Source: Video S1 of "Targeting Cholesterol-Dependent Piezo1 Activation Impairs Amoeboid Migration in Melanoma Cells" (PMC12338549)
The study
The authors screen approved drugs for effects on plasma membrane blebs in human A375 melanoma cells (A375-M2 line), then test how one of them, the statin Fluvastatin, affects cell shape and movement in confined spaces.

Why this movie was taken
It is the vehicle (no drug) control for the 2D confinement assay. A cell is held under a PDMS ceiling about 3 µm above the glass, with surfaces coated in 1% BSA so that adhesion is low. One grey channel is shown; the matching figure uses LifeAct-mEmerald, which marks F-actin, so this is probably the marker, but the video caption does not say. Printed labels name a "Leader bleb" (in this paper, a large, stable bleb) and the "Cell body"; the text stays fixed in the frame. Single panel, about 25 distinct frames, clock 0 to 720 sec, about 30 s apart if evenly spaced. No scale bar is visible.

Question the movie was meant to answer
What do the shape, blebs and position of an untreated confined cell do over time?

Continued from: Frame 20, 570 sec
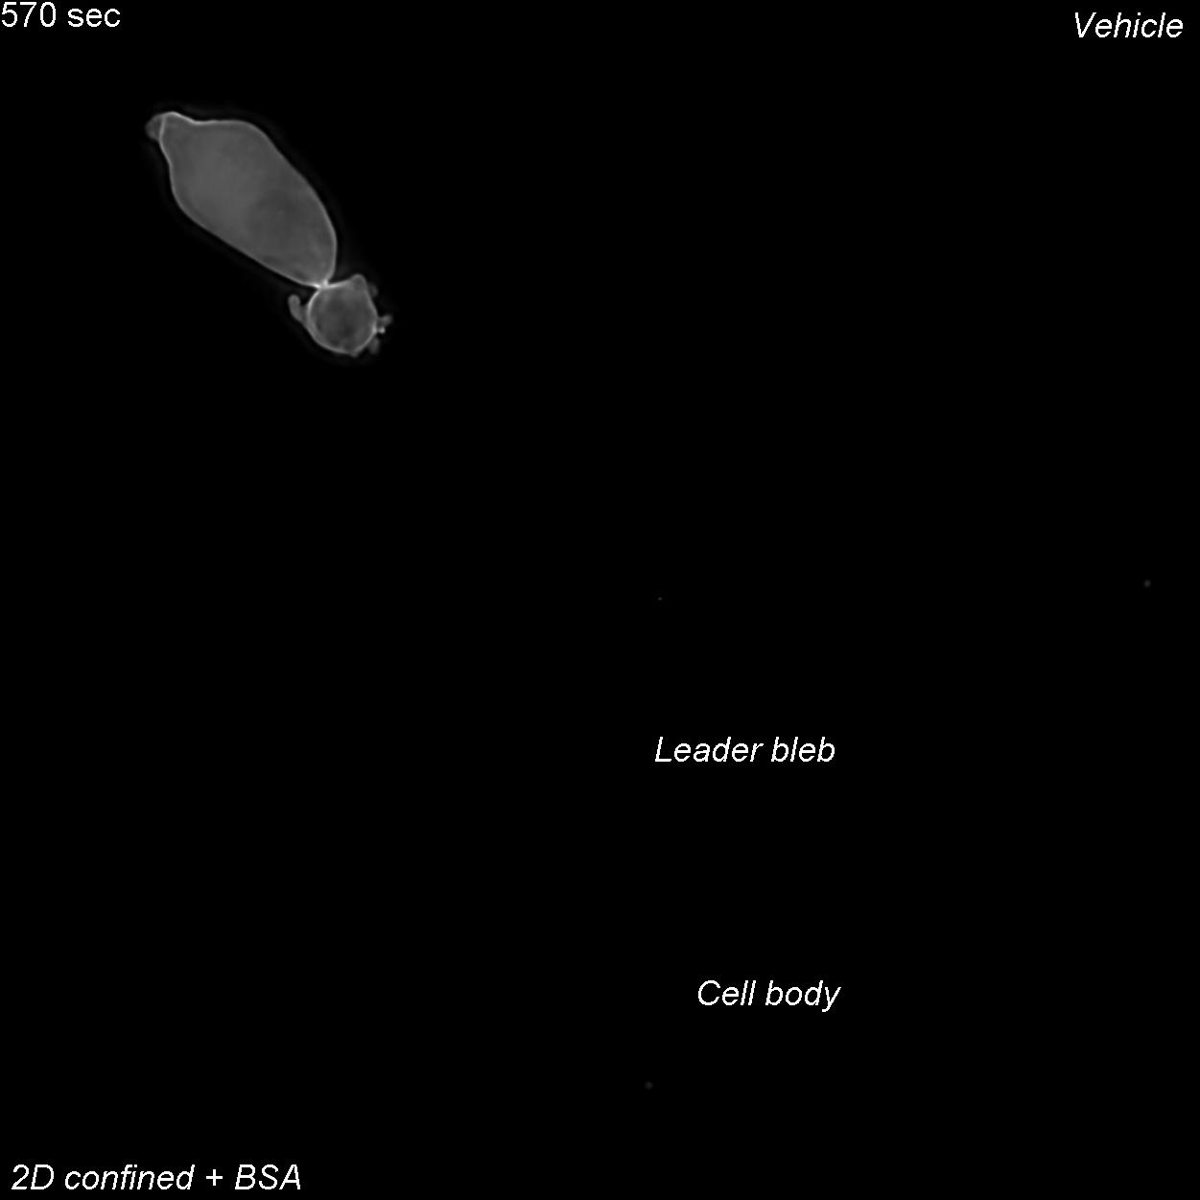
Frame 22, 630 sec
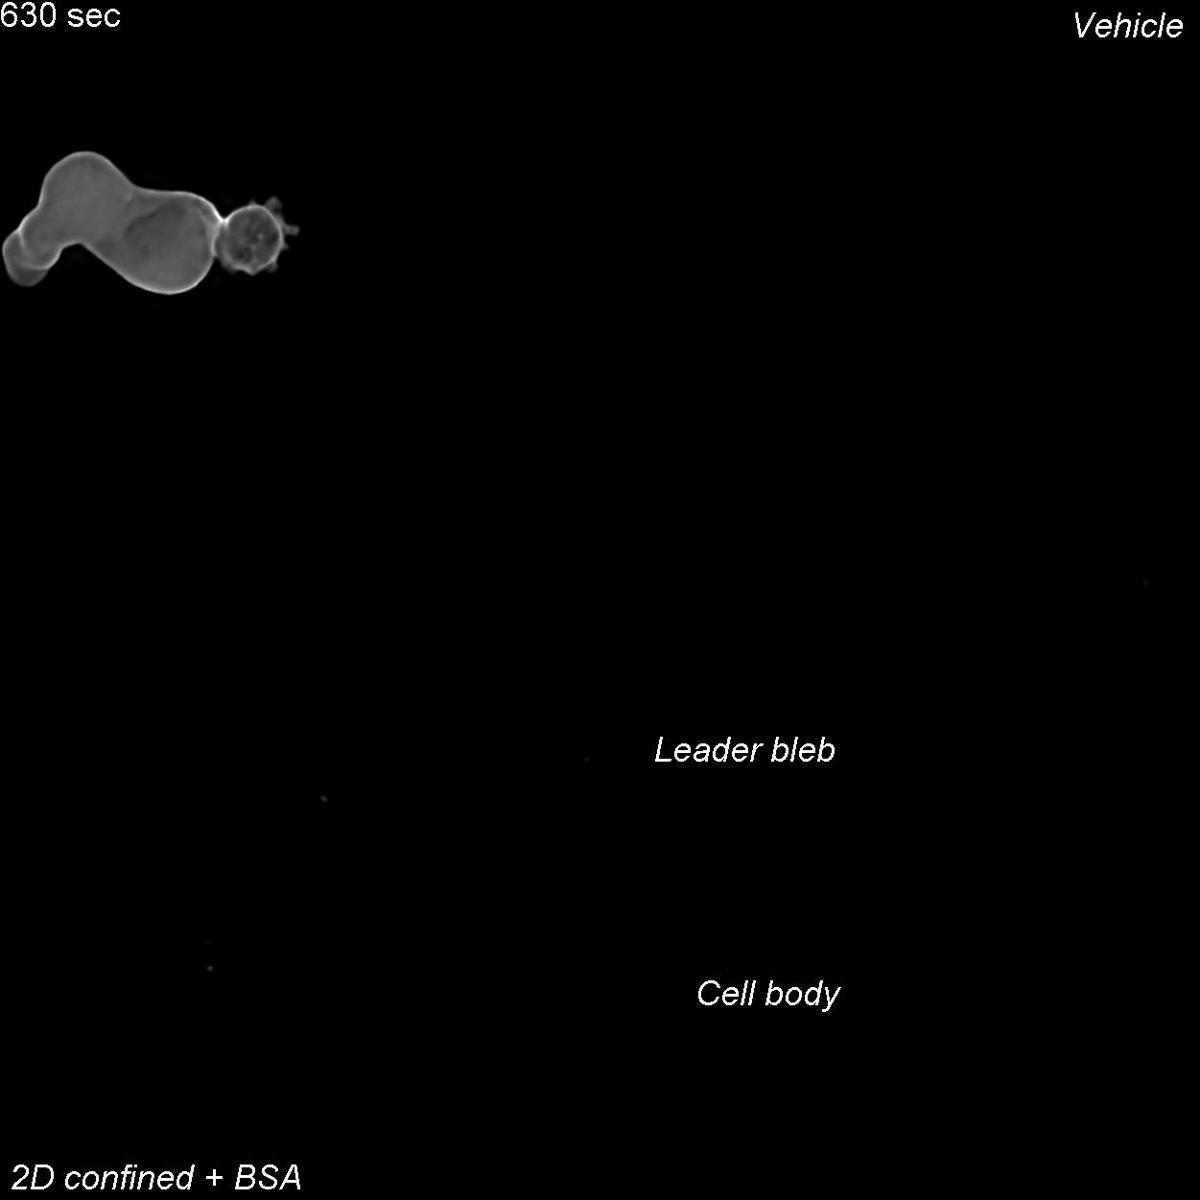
The cell speeds up while turning again: the body covers about 1.75 diameters in 60 sec, in two similar steps, compared with roughly 1.1 in the previous 60. In absolute distance this is about 1.5 times faster, so the rise is not just an effect of the smaller body. Meanwhile the leader bleb swings about 35° by 600 sec and roughly 20° more, in the same sense, by 630 sec.

By 600 sec the spindle has become a long sausage with a dim cap on one flank of its tip. By 630 sec it has divided into a swollen base, a distal lobe and a hooked arm. Successive curved lines cross the arm behind its dim cap, suggesting repeated outgrowth past older cortex. One-sided tip growth probably helps steer the cell.

The neck's compact bright focus gives way to a broader junction, brightest along one side, so contraction there is probably uneven. The body is angular and creased at 600 sec, then rounder, with blebs mainly at its rear.

By 630 sec the dim material regains a sharp, curved front and occupies much of the base. This weakens the mixing explanation and favours nucleus ahead of the neck, though no nuclear marker confirms it.

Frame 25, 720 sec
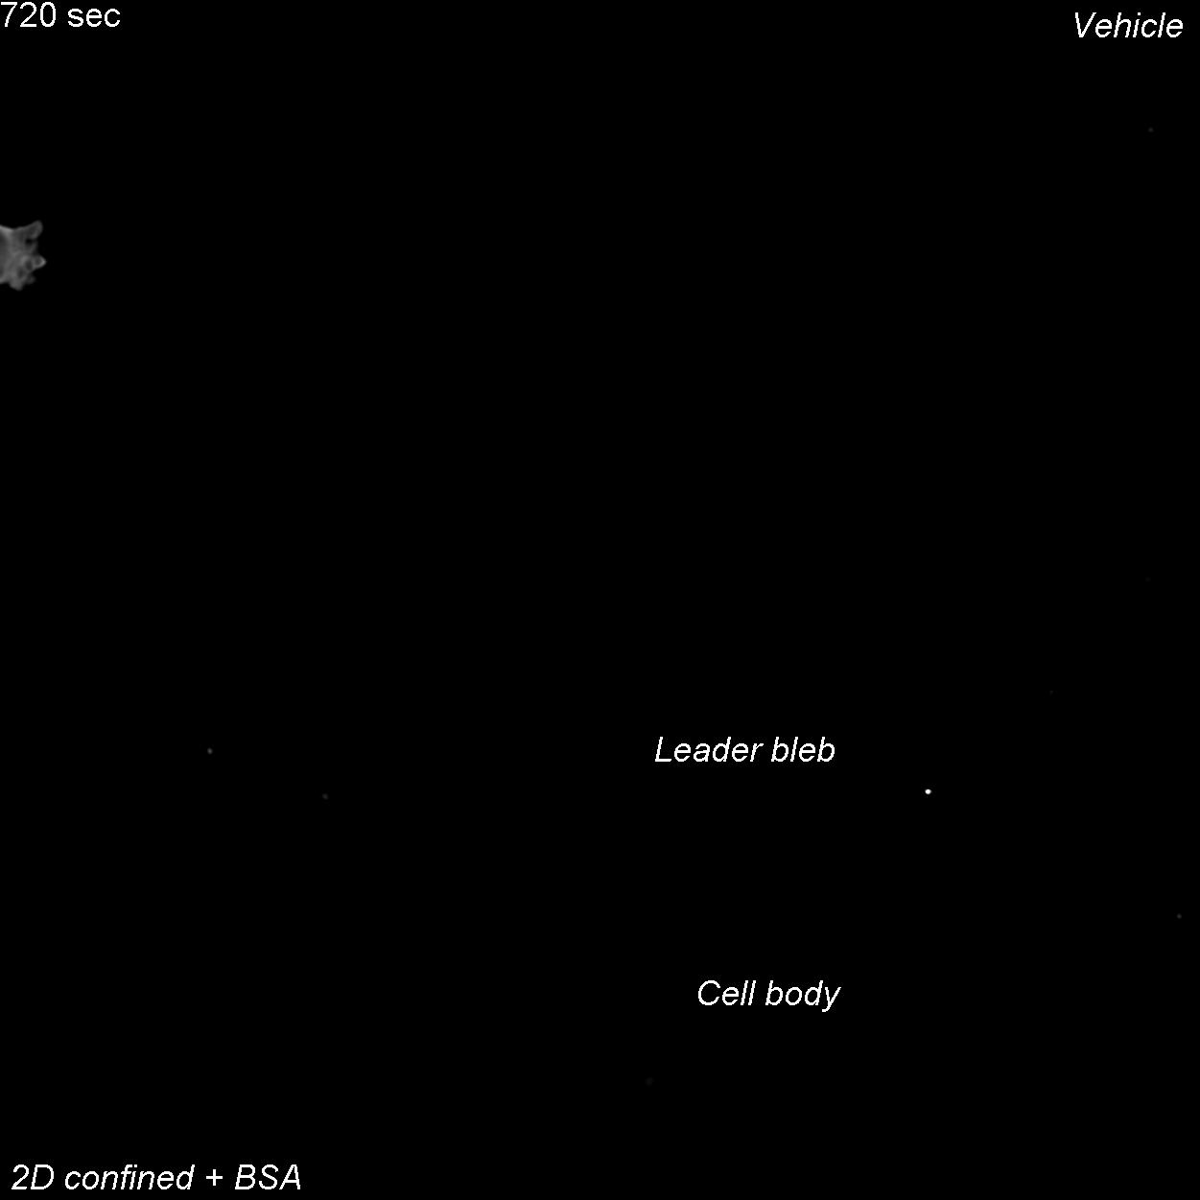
The cell migrates fastest at the end, its body covering about 2.5 diameters by 690 sec in two equal steps, roughly 1.3 per 30 sec against about 0.9 before. By 720 sec only its rear remains in view, and that has advanced by a similar distance.

At 660 sec the leader bleb's visible part has become a bent, two-lobed shape with a continuous rim, swung by about 50°, while the body's path stays nearly straight. The hooked arm is no longer visible, but the bleb extends out of view, so its retraction is uncertain. The neck is again a tight bright point, consistent with renewed actomyosin contraction if this is LifeAct; such a coupling could transmit the bleb's pull to the body.

The body's blebs lengthen into fingers, mainly at the rear, so pressure and cortical weakness persist there. The dim material in the bleb keeps one defined edge at 660 sec, then is largely lost from view, leaving its identity unresolved.

Overall, this untreated cell keeps moving while repeatedly rebuilding its leader bleb.

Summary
The cell moves by keeping a pressurised leader bleb ahead of a smaller, following body, and it steers by rebuilding that bleb. In other confined cells, myosin II tension creates the pressure and retrograde cortical flow supplies traction [PMC8253594]; neither is shown here. At 0 sec the cell already has a leader bleb, a narrow bright neck and a body ringed by small blebs. A lobe appears at the bleb's base at 150 sec, and by 210 sec a new leader from that region has apparently replaced the old one, turning the cell about 90°. The body is already about a fifth narrower by 270 sec, without matching growth of the bleb. From 300 to 360 sec the neck opens, dim contents enter the bleb, the bleb's area rises by roughly 30% over its 270 sec value, and the body falls to about two thirds of its starting diameter. It reaches about half at 390 sec as the neck tightens, partly refills by 420 sec, then slowly shrinks again after 510 sec. By 510 sec a sharply bounded dim region sits in the bleb's base. Turning and reshaping continue through 630 sec, travel is fastest late, only the body's rear remains in view at 720 sec, and at 750 sec the cell has left the field.

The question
The movie answers this clearly for one cell's shape, blebs and position, but only partly for mechanism. The cell stays polarised, bleb ahead and body behind, in nearly every frame (0, 360, 510 sec), except during the leader switch around 180 sec. Its leader bleb persists as a type of structure, but not as one fixed shape or, probably, one continuous bleb. Small body blebs keep changing and are scarcest at 210 and 420 sec. The body moves roughly seven starting diameters in a straight line by 720 sec. By contrast, the Fluvastatin-treated cell in the paper's other movie still makes sizeable blebs but ends the same 720 sec almost where it began. Cortical flow, forces and lasting adhesion are not resolved. One cell per condition cannot show typical behaviour or a drug effect.

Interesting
1. The nucleus may pass through the neck. From 240 to 360 sec the dark area in the body shrinks while a dim area appears and grows in the bleb, and by 510 sec that area is rounded and sharply bounded. Leader blebs generally excluded the nucleus in earlier work [PMC4522647], so this would be unusual. Confidence is moderate; the dim area nearly disappears at 480 sec, and organelle-rich cytoplasm is possible. A live nuclear dye or H2B reporter, with z-stacks, would decide.

2. Travel quickens late, well after most of the body's shrinkage. The body covers similar distances per 30 sec on average up to 570 sec, then accelerates to about twice that by 660–690 sec. A smaller body might drag less, but the delay of about three minutes after the smallest earlier size (390 sec) weakens this as the sole cause; the cell also travels straighter late. The later step sizes in body diameters partly reflect its shrinkage. The speed-up is fairly certain, its cause a guess; many tracked cells, with body area and traction measured, could test it.

3. The tip repeatedly forms dim caps beyond bright curves (0, 150, 360 sec), which may be membrane escaping old cortex, often to one side, and steering the cell. Confidence is moderate; folds remain possible. Faster imaging of membrane, F-actin and ezrin, plus local cortical ablation, would test this.

